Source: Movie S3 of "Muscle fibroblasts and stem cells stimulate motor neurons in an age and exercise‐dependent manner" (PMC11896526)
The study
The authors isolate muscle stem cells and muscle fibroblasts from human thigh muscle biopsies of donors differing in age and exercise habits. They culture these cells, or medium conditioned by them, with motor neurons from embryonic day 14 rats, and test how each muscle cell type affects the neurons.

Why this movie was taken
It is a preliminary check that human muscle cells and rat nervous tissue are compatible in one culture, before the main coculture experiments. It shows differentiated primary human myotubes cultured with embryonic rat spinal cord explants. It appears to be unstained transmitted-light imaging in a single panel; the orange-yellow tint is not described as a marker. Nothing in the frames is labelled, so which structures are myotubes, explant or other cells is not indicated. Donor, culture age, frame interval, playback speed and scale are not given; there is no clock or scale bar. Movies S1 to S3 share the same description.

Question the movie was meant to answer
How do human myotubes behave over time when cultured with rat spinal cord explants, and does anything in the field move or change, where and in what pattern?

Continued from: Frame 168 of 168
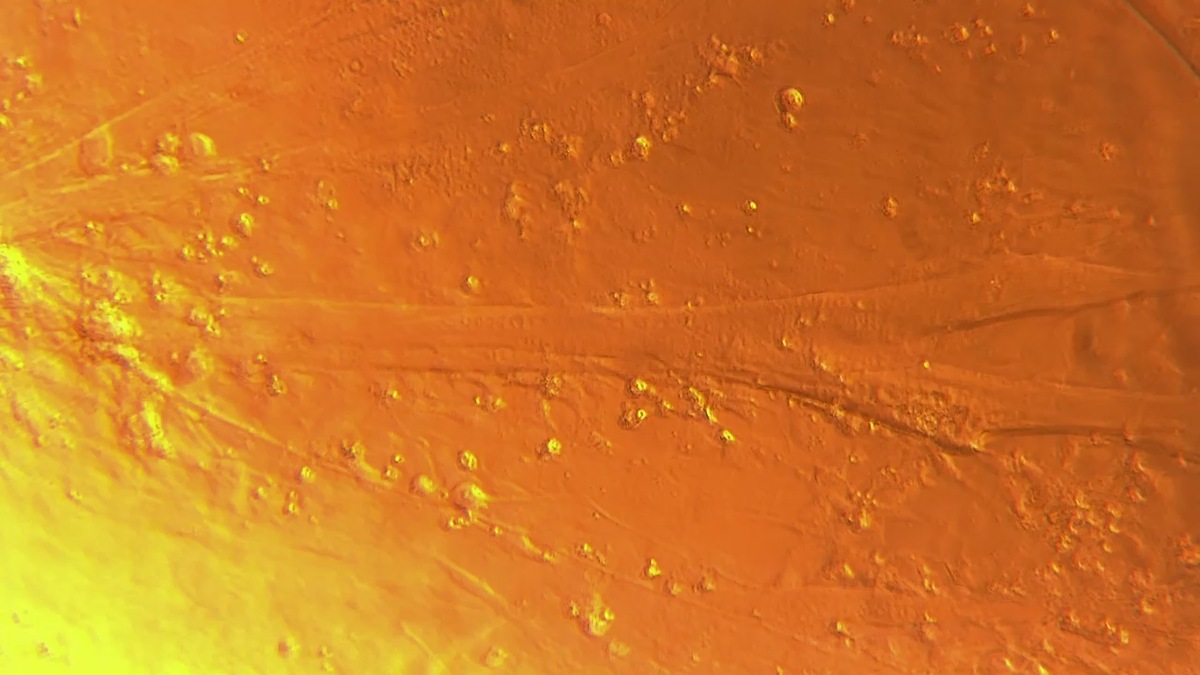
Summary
Human myotubes, probably the broad forked strap, contract rhythmically in culture with rat spinal cord. Ten contractions begin near frames 2, 20, 38, 57, 75, 92, 109, 127, 145 and 164, on average 18 frames apart (range 17 to 19). Each starts abruptly within one to three frames, is held for about five frames and relaxes over the next eight or so. The strap's central stretch shortens by a little under 1% and swings toward its lower border by about 3% of its width, probably as it straightens between its attachments. The last contraction is still in progress at frame 168.

In muscle generally, calcium release engages actomyosin, and calcium reuptake plus elastic recoil restores length; anchored ends turn most of the force into tension. No calcium or force was measured. The complete contractions stay the same size, and the strap keeps its fork and attachments without contracture. Rounded cells away from it neither scatter nor visibly multiply. Seconds per cycle are unknown.

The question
The movie answers the movement part clearly. The muscle moves along most of its visible length: the strands beside the dense zone, the strap's middle, the dark border, the granular cluster and both arms of the fork. The side nearer the dense zone and the fork side move toward each other, which is contraction and not drift. Attached bodies ride along, including some beside the strap's upper edge, while bodies farther away and the core of the dense zone stay still. All these parts start within about one frame of each other, so the contraction is synchronous at this frame rate. The pattern does not follow the 10-frame compression refresh of the file. Human muscle and rat tissue coexist well enough for repeated contraction during the recording; innervation and long-term compatibility are not shown. The companion movies, S1 and S2, also show muscle moving, less regularly, but neither is described as a culture without explants.

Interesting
1. The regular rhythm suggests a repeating trigger. Primary human myotubes usually contract only when innervated or stimulated, and receptor blockers such as tubocurarine stop contraction in rat-human cultures (PMC6151842). Embryonic rodent cord cultures also burst spontaneously (PMC7198714). Nerve drive is therefore likelier than spontaneous muscle firing, but it is an inference. Tubocurarine and muscle-only cultures would test it.

2. The held position suggests a short burst of fused twitches more than a single twitch, although slow calcium clearance or an unknown high frame rate could look the same. Confidence is moderate for the plateau and low for its cause. Calcium imaging with known timing would test it.

3. The end beside the dense zone returns about one to two frames before the granular cluster in nearly every cycle, although both start together. Uneven relaxation or uneven attachment stiffness could explain this. Confidence is moderate for the delay and low for the cause; local force mapping would help.

4. The evenly spaced row of rounded outlines is present from frame 1 to 168 and moves with the strap, so these are probably aligned nuclei in a fused myotube. A human-specific nuclear antibody with myosin heavy chain would settle identity and species.

